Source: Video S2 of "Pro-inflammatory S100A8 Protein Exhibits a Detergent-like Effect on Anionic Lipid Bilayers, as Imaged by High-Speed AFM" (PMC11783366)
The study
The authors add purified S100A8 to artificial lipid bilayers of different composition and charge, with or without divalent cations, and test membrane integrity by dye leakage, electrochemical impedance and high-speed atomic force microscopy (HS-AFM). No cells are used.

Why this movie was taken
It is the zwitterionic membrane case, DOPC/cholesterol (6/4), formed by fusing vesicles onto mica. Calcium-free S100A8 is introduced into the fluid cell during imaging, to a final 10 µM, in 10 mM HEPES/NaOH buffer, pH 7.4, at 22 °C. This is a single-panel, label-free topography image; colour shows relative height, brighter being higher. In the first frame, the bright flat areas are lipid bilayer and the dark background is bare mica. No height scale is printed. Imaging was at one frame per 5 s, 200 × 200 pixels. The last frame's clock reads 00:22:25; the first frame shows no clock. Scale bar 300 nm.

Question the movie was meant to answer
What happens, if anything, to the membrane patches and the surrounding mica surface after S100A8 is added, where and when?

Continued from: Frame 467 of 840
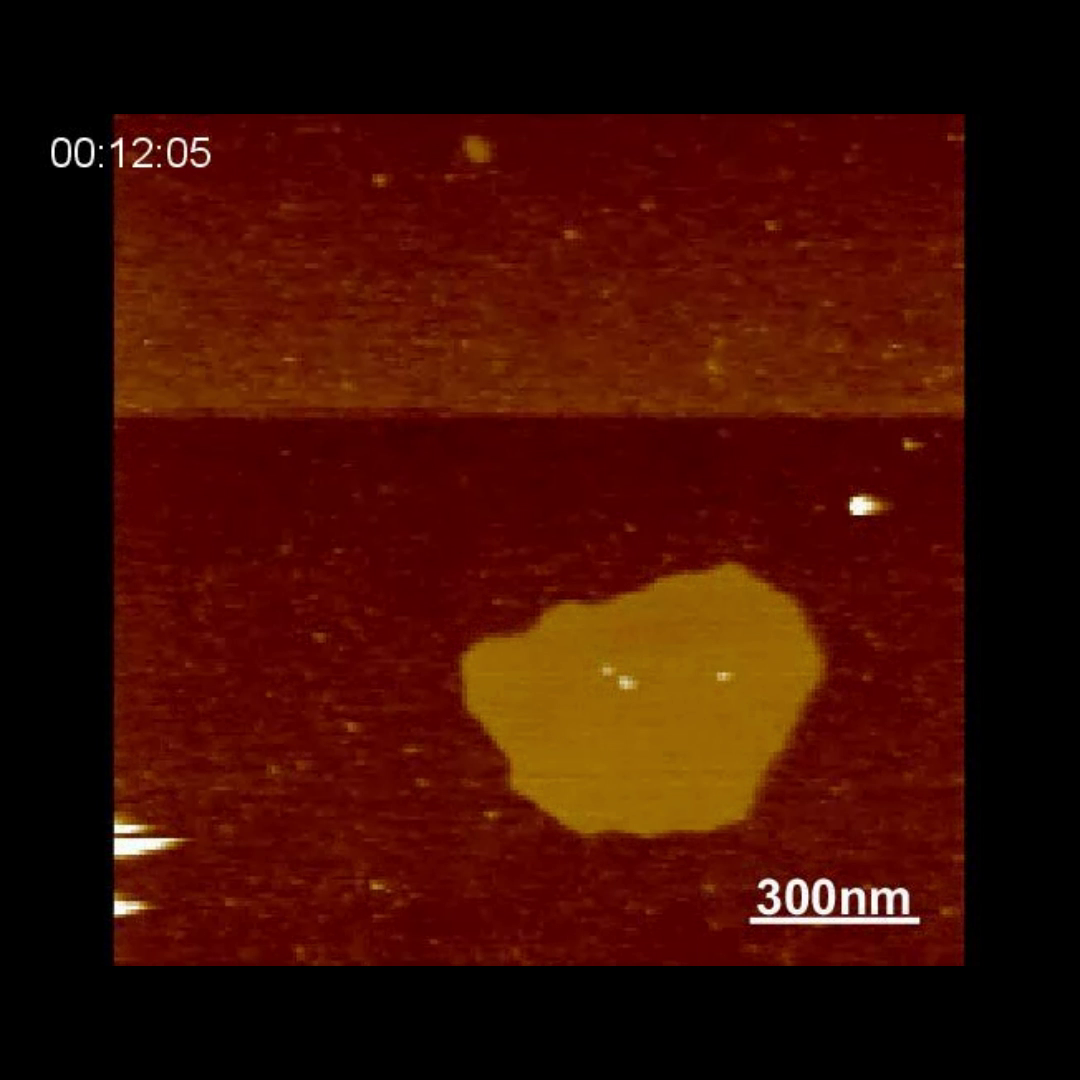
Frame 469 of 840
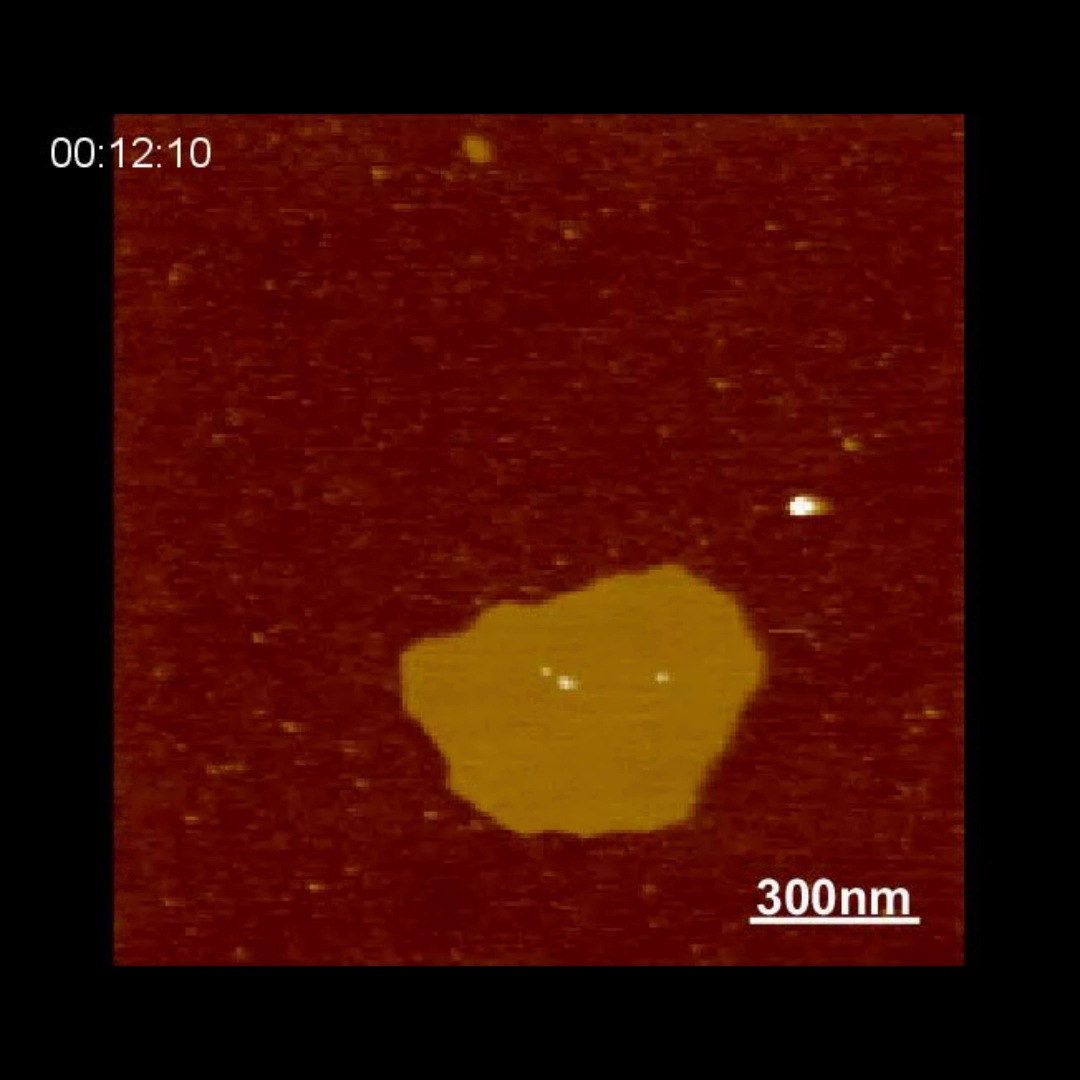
The neutral bilayer and the deposits on the mica show no real change over these 5 s. The large DOPC/cholesterol patch, its three particles, the tall object beside it and the nearby mica specks all shift together by about 100 nm, so the scan area was moved and the membrane did not slide. The small patch and its neighbouring specks, already displaced above the break at 12:05, now stay put, confirming that the small patch had not moved either. The very tall objects at the left have left the field rather than desorbed.

The large patch keeps its roughly 640 nm width, upper left bay and right corner, with no resolved pores or grain on its face. Several mica specks reappear in the same arrangement, which strengthens the view that part of the deposit, probably S100A8, is firmly held. With the height offset gone, low grain is visible across the whole mineral, without clear net gain.

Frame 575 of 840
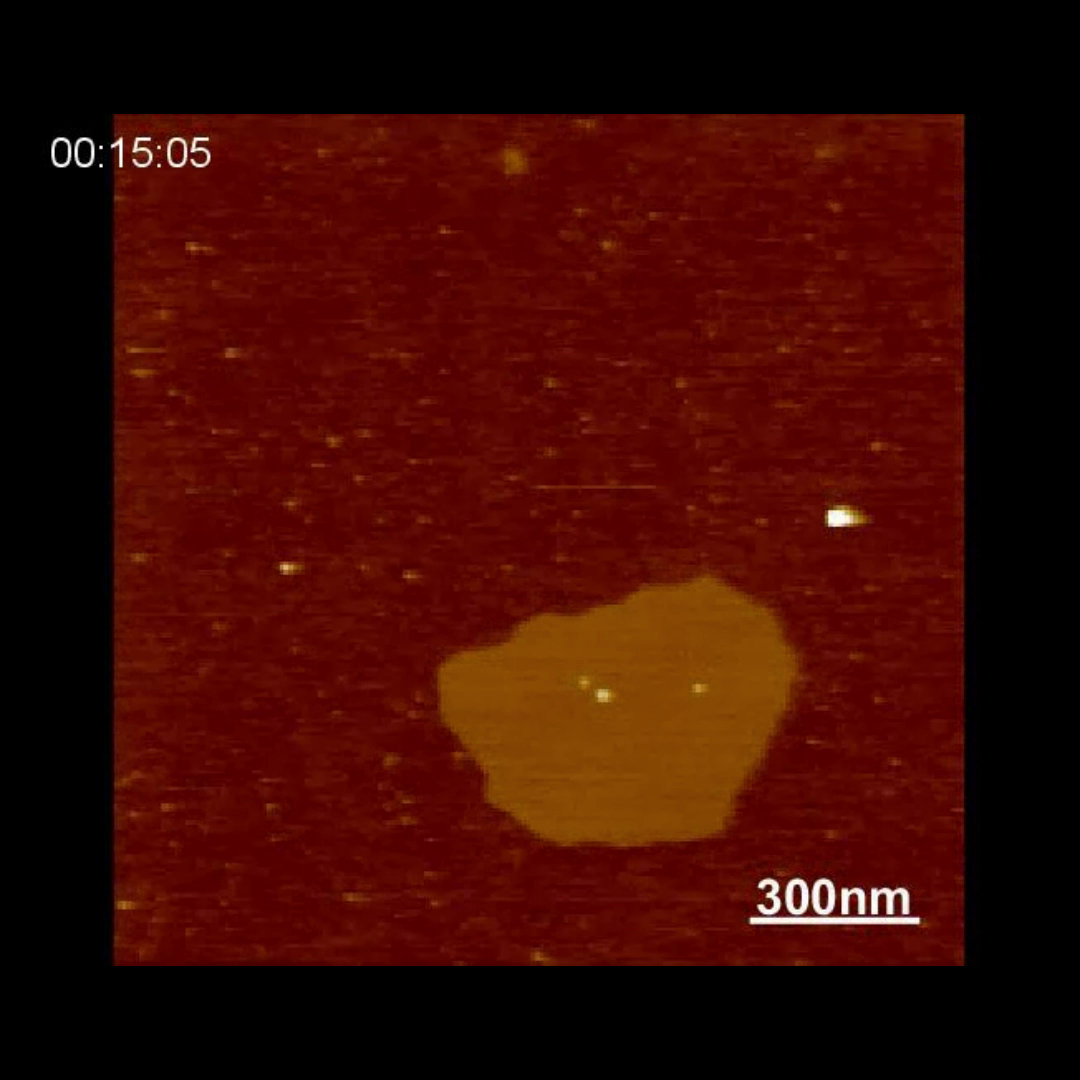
The neutral bilayer keeps its area while material, probably S100A8, continues to exchange on the mica. Once drift is allowed for, the large DOPC/cholesterol patch keeps its width near 640 nm, its upper left bay and its anchored particles. At most its upper right rim is trimmed slightly, close to the pixel limit, and no pore or protein-like grain is resolved inside. The small patch also survives, steady at just under 50 nm across.

Some mica deposits come and go: a taller speck below and to the left of the large patch is present at 13:10 and 13:35, then gone by 14:10, while one near the upper edge persists throughout. This suggests a mixture of loosely and firmly held material.

Throughout these three minutes both membrane patches look steadily lower relative to the mica, and the large patch's apparent step shrinks by more than a third. A protein layer slowly raising the mineral surface would do this without adding many taller specks, though changed tip force or height scaling could too. True thinning is less likely, because the large patch does not spread or break.

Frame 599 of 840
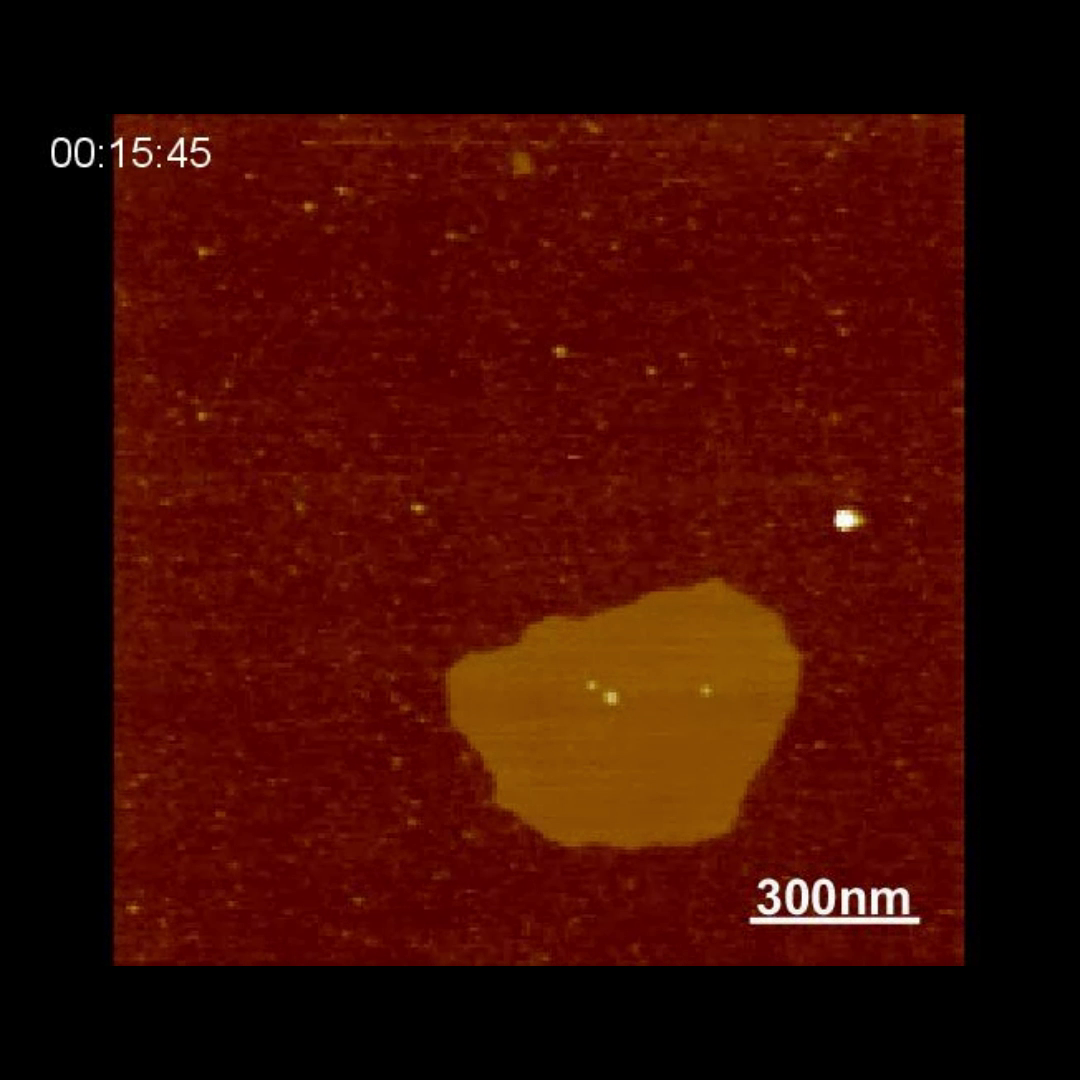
The neutral bilayer stays intact while small deposits, probably S100A8, keep exchanging on the mica beside it. A taller deposit left of the large DOPC/cholesterol patch is present at 15:10, gone by 15:20 and still absent when tracking is sharp at 15:45, so it really left, perhaps with help from the tip. Two others settle on open mica above the patch, one by 15:25 and one by 15:40, and both hold their places through 15:45. Binding is therefore still going on, but without clear net gain: the finer, denser grain from 15:30 appears as the rims sharpen, so it is mostly recovered detail.

The membrane's apparent height recovers only in part by 15:40, staying well below its level at 12:10. Tracking or tip force therefore explains the short dip, but not the longer decline, which still fits a layer slowly rising on the mica. The patch's outline and its three anchored particles are preserved, and even in these sharper scans its face shows no pores or matching grain.

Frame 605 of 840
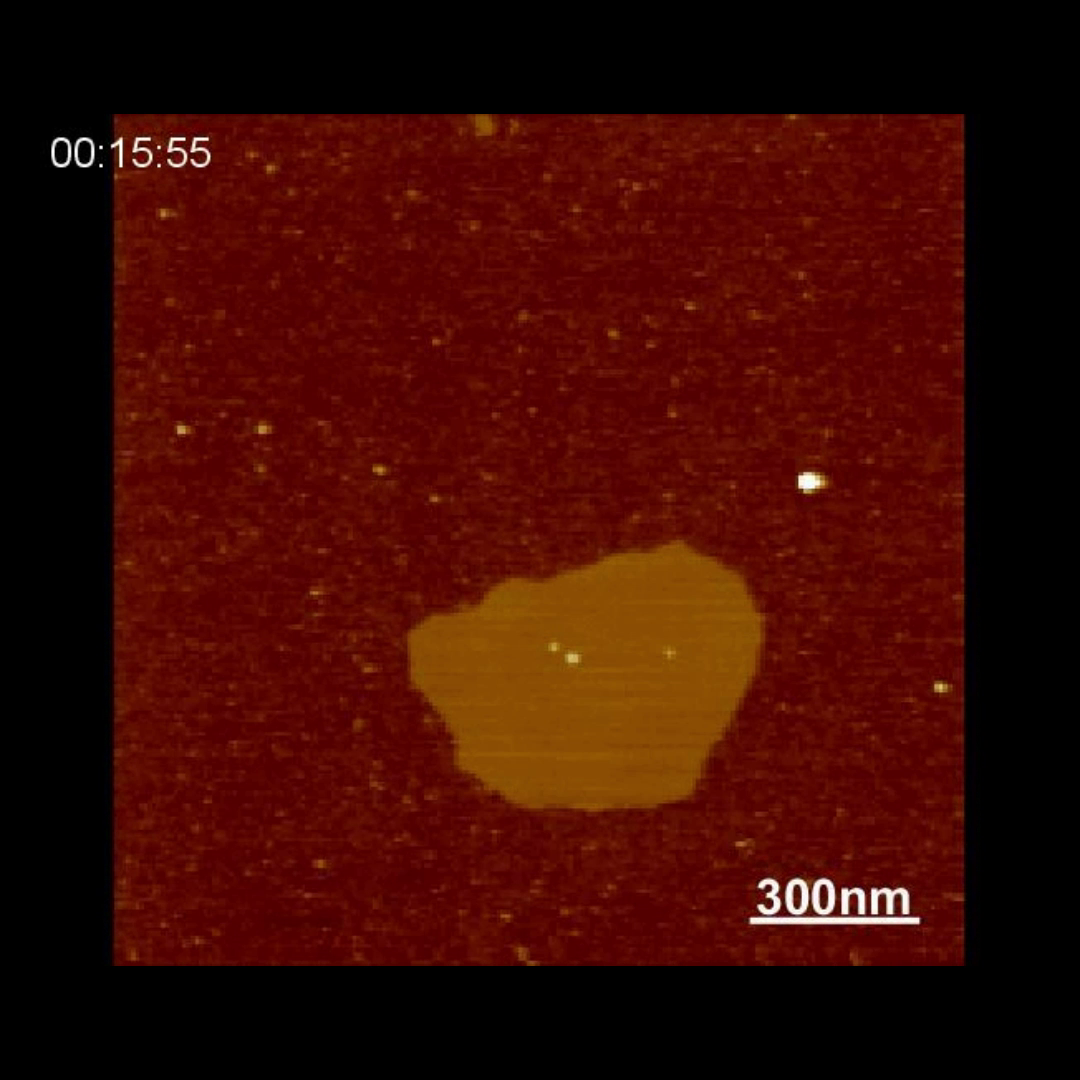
The neutral bilayer stays intact, while deposits that are probably S100A8 keep exchanging on the mica within seconds. After allowing for the shared shift of the whole field, two taller particles appear on open mica to the left of and above the large DOPC/cholesterol patch at 15:55, where neither was visible at 15:50. They have been caught in only one scan, so how firmly they are held is unknown. One of the two deposits I described as settled at 15:45 is no longer distinct at 15:50, and only a faint speck marks its site at 15:55; the other remains. Holding for a few scans therefore did not mean lasting attachment, and gains and losses still roughly balance.

The large patch keeps its width near 635 nm, its upper left bay and its three anchored particles, with no resolved pores or grain. At 15:50 membrane and mica rise together before an abrupt step, which is a height offset, not swelling or protein coating. The particle now at the far right has drifted into view.

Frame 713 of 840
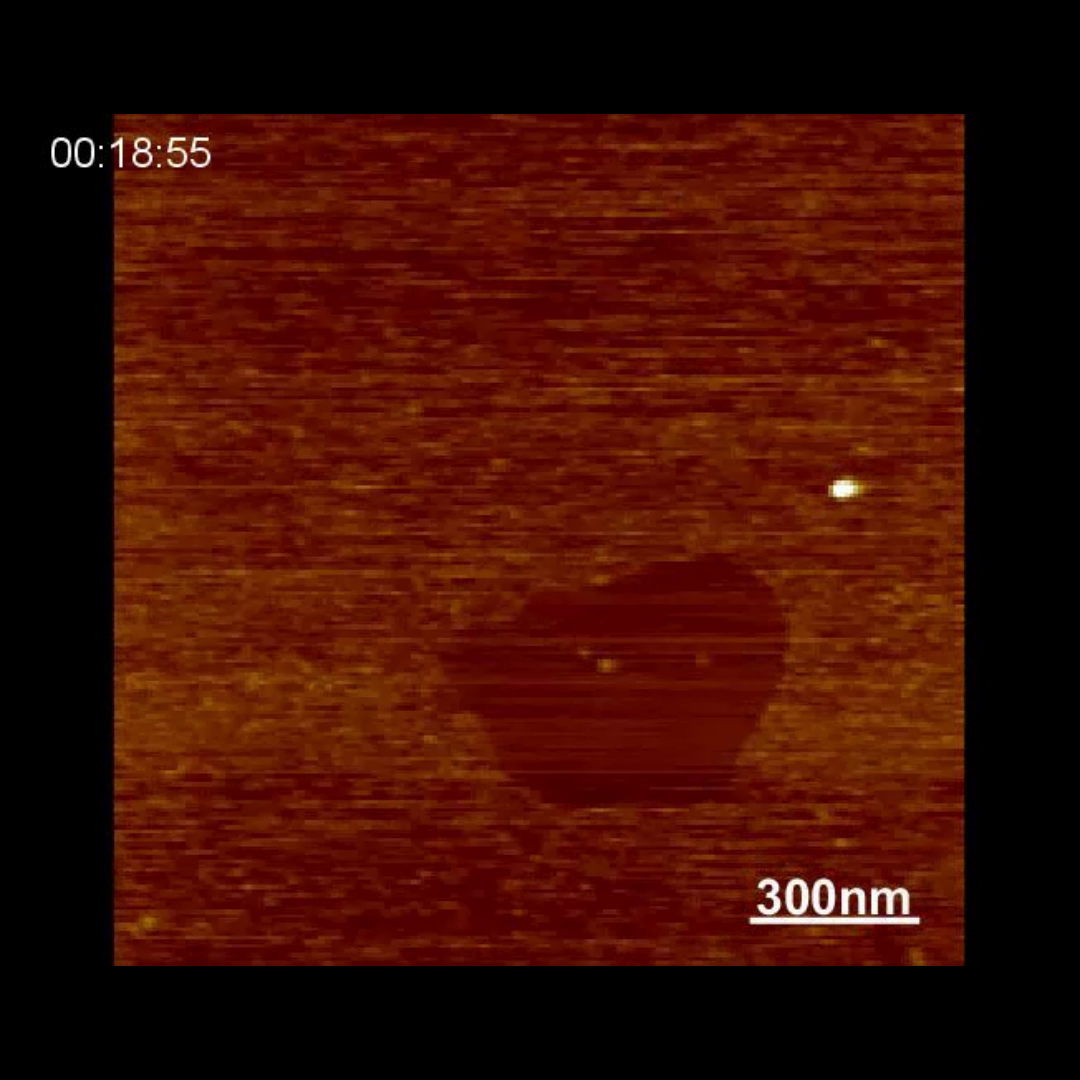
S100A8 is probably now building a layer on the mica that outgrows the neutral bilayer beside it. The bilayer still stands clearly above the mineral at 16:25, is level with it by about 17:40, and looks lower from 17:50 through 18:55. A height offset moves both surfaces together, so it cannot reverse their order. The patch has not dissolved into a hole: it keeps its overall outline and its three anchored particles, shifted only by shared drift, and its face carries no matching grain while the mica grows coarser and streakier. The change continues, faster, the slow loss of height difference seen since about 10:45, so the layer was probably filling in even while its texture looked steady.

The lipid part of a DOPC bilayer is about 4.5 nm thick in other work [PMC3588056], so the layer may be more than flat-lying dimers. S100A8 homodimers are its minimal unit, and tetramers are described with calcium [PMC4888247], which is absent here, so stacking or crowding on the mineral is as likely as solution oligomers. A changed tip force, pressing down the soft bilayer or misreading the two surfaces, could contribute, as could loose protein causing the streaks. The slightly narrower left side may be rim loss, or tall neighbouring deposits hiding the rim; small pores remain hard to exclude.

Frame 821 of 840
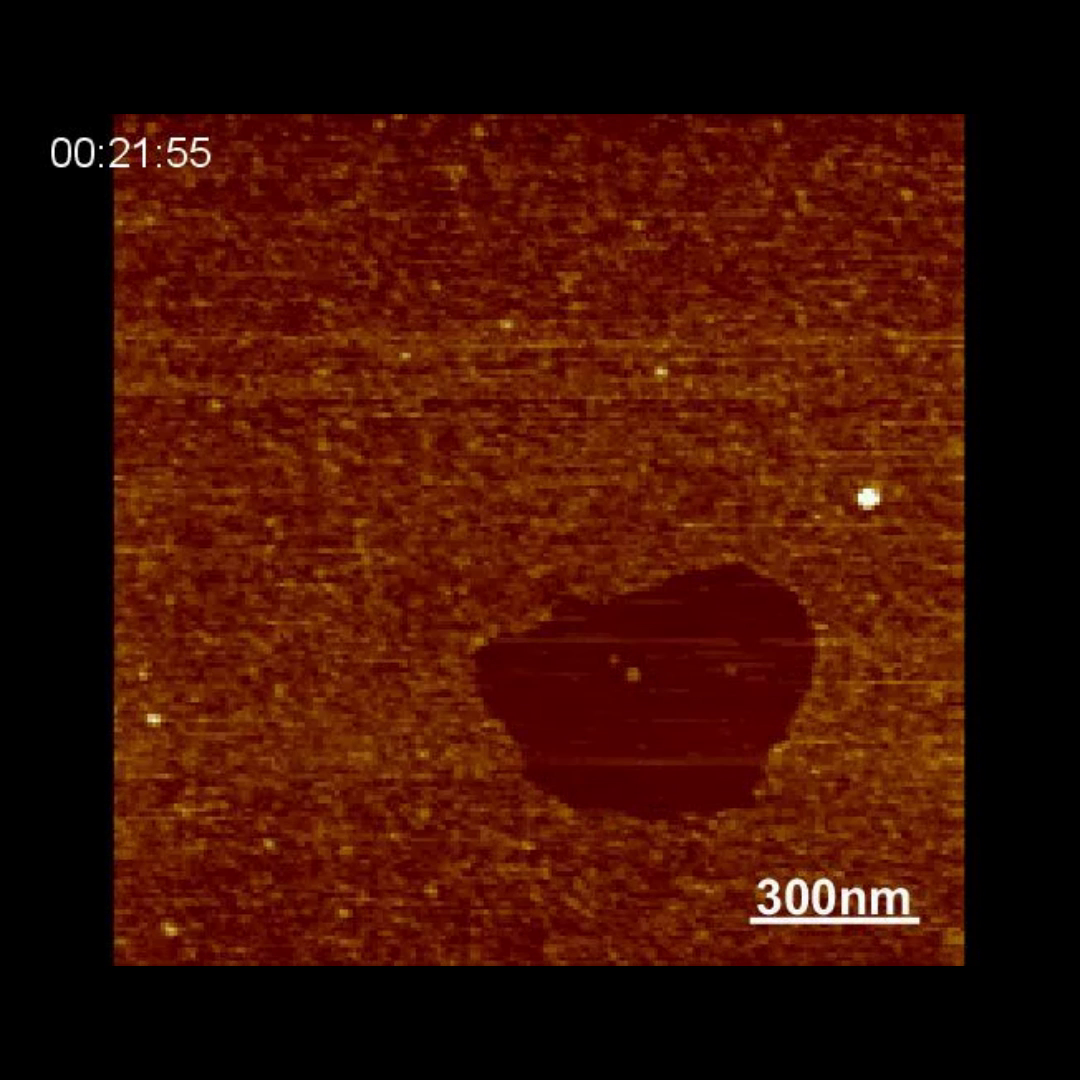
Material that is probably S100A8 now forms a dense, fine-grained layer on the mica, standing above a neutral bilayer that stays smooth and intact. The streaks seen at 18:55 resolve into grain by 19:55. The bilayer still looks lower than the mineral in these sharper scans, so poor tracking alone no longer explains the reversal, though uneven tip compression still could. If lipid had dissolved, the exposed mica should have filled with grain too. Instead the area stays clean for three minutes and its three anchored particles keep their spacing. Individual specks near the left edge and above the patch recur by 21:55, so part of the layer is firmly held.

The patch holds near 610 nm wide, with no pores resolved. Its small narrowing since 15:55 need not be rim loss, because the finite tip makes a raised patch look wider and a sunken one narrower. Deposits now crowd the lower right rim without spreading inward, so S100A8 probably avoids this membrane rather than dismantling it.

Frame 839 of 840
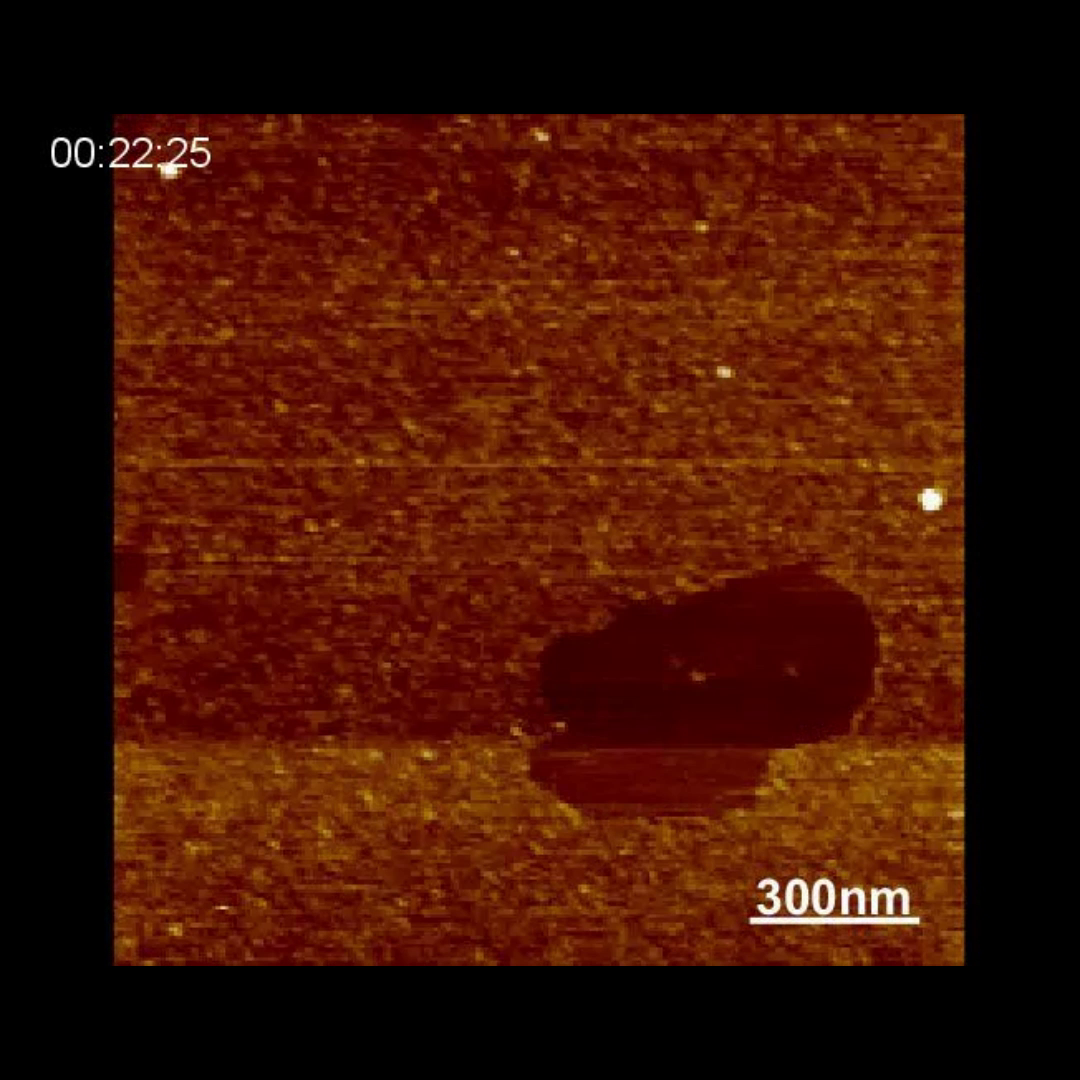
The neutral bilayer ends the recording intact, while the mica around it keeps its dense layer, probably S100A8. Through 22:20 the DOPC/cholesterol patch stays near 610 nm wide, with its three particles in place, no resolved pores and no spread of grain inward from the rim. The layer still exchanges some material: one taller deposit left of the patch is gone by 22:05, another above it is caught in only that scan, and others recur throughout.

At 22:25 the patch has not been cut in two. Membrane, particles and mica deposits above the break all shift together by about 110 nm, so the scan area moved. A smooth, low area entering at the left edge is probably another bilayer, also free of grain. It is not the small patch, which lay above the large one; at that site the rough layer now makes it impossible to say whether the small patch survives.

Overall, the movie shows limited edge loss, mostly in the first ten minutes, that then stops, and gradual adsorption to mica from about 5:00 onward. Whether S100A8 caused the edge loss, the identity of the layer, thin or mobile binding and small pores remain unresolved.

